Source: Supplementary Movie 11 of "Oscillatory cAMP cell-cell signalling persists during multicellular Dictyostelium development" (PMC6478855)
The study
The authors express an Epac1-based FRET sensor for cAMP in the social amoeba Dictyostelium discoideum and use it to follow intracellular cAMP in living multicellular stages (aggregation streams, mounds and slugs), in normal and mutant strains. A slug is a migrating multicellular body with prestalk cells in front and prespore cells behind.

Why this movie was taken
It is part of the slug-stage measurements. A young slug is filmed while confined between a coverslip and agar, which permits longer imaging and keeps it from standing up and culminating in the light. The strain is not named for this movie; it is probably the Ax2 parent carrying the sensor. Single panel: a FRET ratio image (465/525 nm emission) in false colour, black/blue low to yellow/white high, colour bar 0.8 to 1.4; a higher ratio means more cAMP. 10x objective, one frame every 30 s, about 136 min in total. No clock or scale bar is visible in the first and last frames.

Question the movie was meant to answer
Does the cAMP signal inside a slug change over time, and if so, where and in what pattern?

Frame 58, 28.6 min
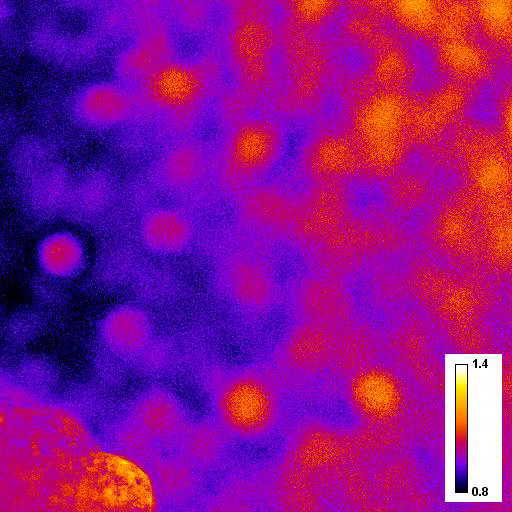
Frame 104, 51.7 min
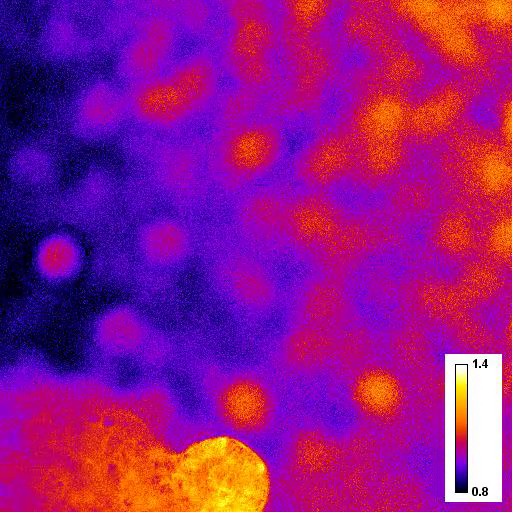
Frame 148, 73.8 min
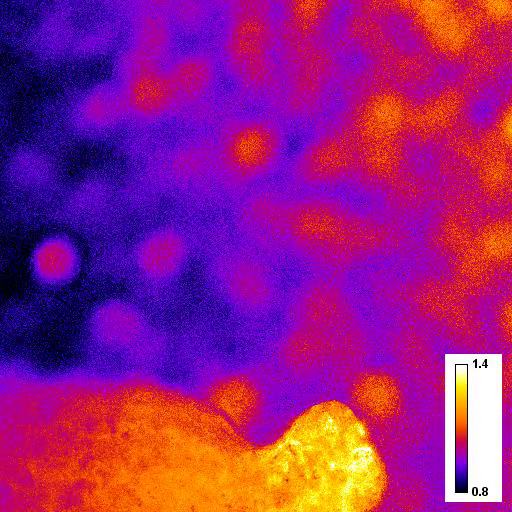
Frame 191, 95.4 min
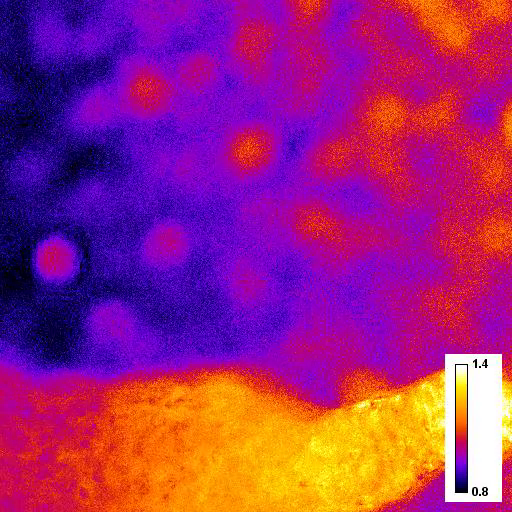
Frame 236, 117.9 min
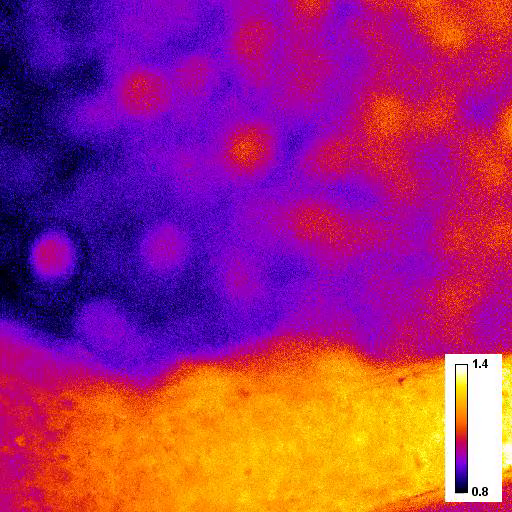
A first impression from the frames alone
CAMP pulses persist in a migrating slug for about two hours and travel from front to rear. Seen: body tissue alternates between about 1.0 and 1.12-1.15. The kymograph at the rear flank shows evenly repeating stripes from tissue entry to the end, while the background beside it stays flat. In closely sampled stretches the nose rises before the rear by up to about 2 min. Established: adenylyl cyclase relay with receptor adaptation and phosphodiesterase produces travelling waves in aggregation. Inference: the same excitable relay still runs in this slug. The interest is that another group, using a different sensor, saw cAMP oscillations disappear by the slug stage (PMC6345914). Confinement, slug age or sensor affinity could explain the disagreement.

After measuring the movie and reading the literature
CAMP waves run backward through a confined slug
In one young Dictyostelium slug squeezed between glass and agar, a chemical signal pulsed every 3.5 to 4.5 minutes for about two hours, and all 30 pulses measured moved from front to rear, as the source paper already states and plots.

First, what is missing. No cAMP-insensitive sensor appears in the Methods or supplements read, and the authors could not inhibit adenylyl cyclase A in slugs. The cause of the pulses in slugs is therefore inferred. This is also one slug, and neither of the two other usable slug movies shows the same train through the whole body.

What is seen is clear. A migrating slug is led by its prestalk tip. From entry to the last minutes, tissue in this confined young slug rises and falls rhythmically. All 30 rear pulses tested between 18 and 134 min arrive first in front, and the same test on time-reversed data gives the opposite in all 30. Three background boxes vary by 0.002-0.003 against 0.04-0.09 in tissue. The rear lags by 1.8 min over 240 pixels, nominally 160-200 um/min.

Several measurements limit this. The first 100 pixels behind the front pulse almost together, so the origin is not pinned down. Correlation is poor far forward in the late movie, where the scale clips. Spacing is not even: intervals shorten from 4.47 to 3.55 min near 80 min, and rear amplitude halves in a fixed box that sees changing tissue.

The best explanation is a cAMP wave train from the tip, continuing mound signalling. Caffeine in mounds and heat in a cyclase mutant at the aggregate stage stop the same signal. Relay itself is untested, since independent oscillators with a phase gradient could look alike. Thickness changes are unlikely but cannot be excluded without raw channels: front speed pulses at 4.3 min too, while background subtraction leaves pulses intact in aggregating cells.

A free slug pulses in front with a nearly flat tail, and a prestalk-sensor slug undulates slowly. The intended repeat, Movie 12, is identical to the regeneration Movie 15 as deposited.

The finding is already the paper's headline: abstract, Results, Fig. 7a,b and legend report it from this movie. PMC6345914 saw 0 of 24 slugs oscillate with Flamindo2. The conflict is real and this movie cannot settle it; confinement alone is not enough, because free slugs here also pulse at the front. The same slugs, confined and free, with both sensors and a cAMP-insensitive control, would decide.

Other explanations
1) Thickness or contraction mixing tissue with background. For: front speed also pulses at 4.3 min. The ratio in this movie appears unsubtracted (inferred: structured background ratio). Against: Fig. S2D oscillates with and without subtraction, though in aggregating cells; pulse size does not track tissue-minus-background contrast, which stays near 0.26-0.29 while 2 SD falls from 0.059 to 0.043 from rear to front (weak test because of clipping and saturation). No raw channels available, so not excluded. About 6%.
2) Lamp, focus or display flicker. Against: background 0.002-0.003 and graded phase. Under 1%.
3) pH or other effect on the fluorophores. Untested in slugs. About 2%.
4) Phase gradient of independent oscillators. Not excluded by any test here; the near-simultaneous period change at several positions mildly favours one pacemaker. About 20-25%, given real cAMP oscillation.
5) Disagreement with PMC6345914: confinement, age, light or sensor. Flamindo2 resolved tight-mound waves, but its authors allow that slug changes could be below detection. Free slugs in this paper do pulse at the front, so confinement alone cannot explain it. Unresolved.

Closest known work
PMC6478855 (source, opened): the same slug and the same claim. Nothing of the main finding is left as new; only the within-slug period shortening is undescribed in its text.
PMC6345914 (opened at selected passages): Flamindo2; same mound waves, opposite in slugs, 0 of 24 migrating slugs oscillating over 20 min.
PMC9300675 (opened at selected passages): calcium waves end at slug onset, irregular bursts later; lists both cAMP papers.
Optical-density waves in slugs: known only as cited by the first two; originals not opened.

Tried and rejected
Flicker or bleaching: rejected by background boxes. Reverse wave near the tip: cross-correlation ambiguity, though 370-410 px remains poorly correlated. Skipped beats (6.5-10.5 min gaps): mostly recovered at lower threshold, not at x = 210 after 116 min. SM12 as a replicate: same file content as SM15. Oscillation test on that file: peaks often sat at the edge of the searched band (39.4 frames), so no period was taken. Fig. 7a scale bar for calibration: not used.

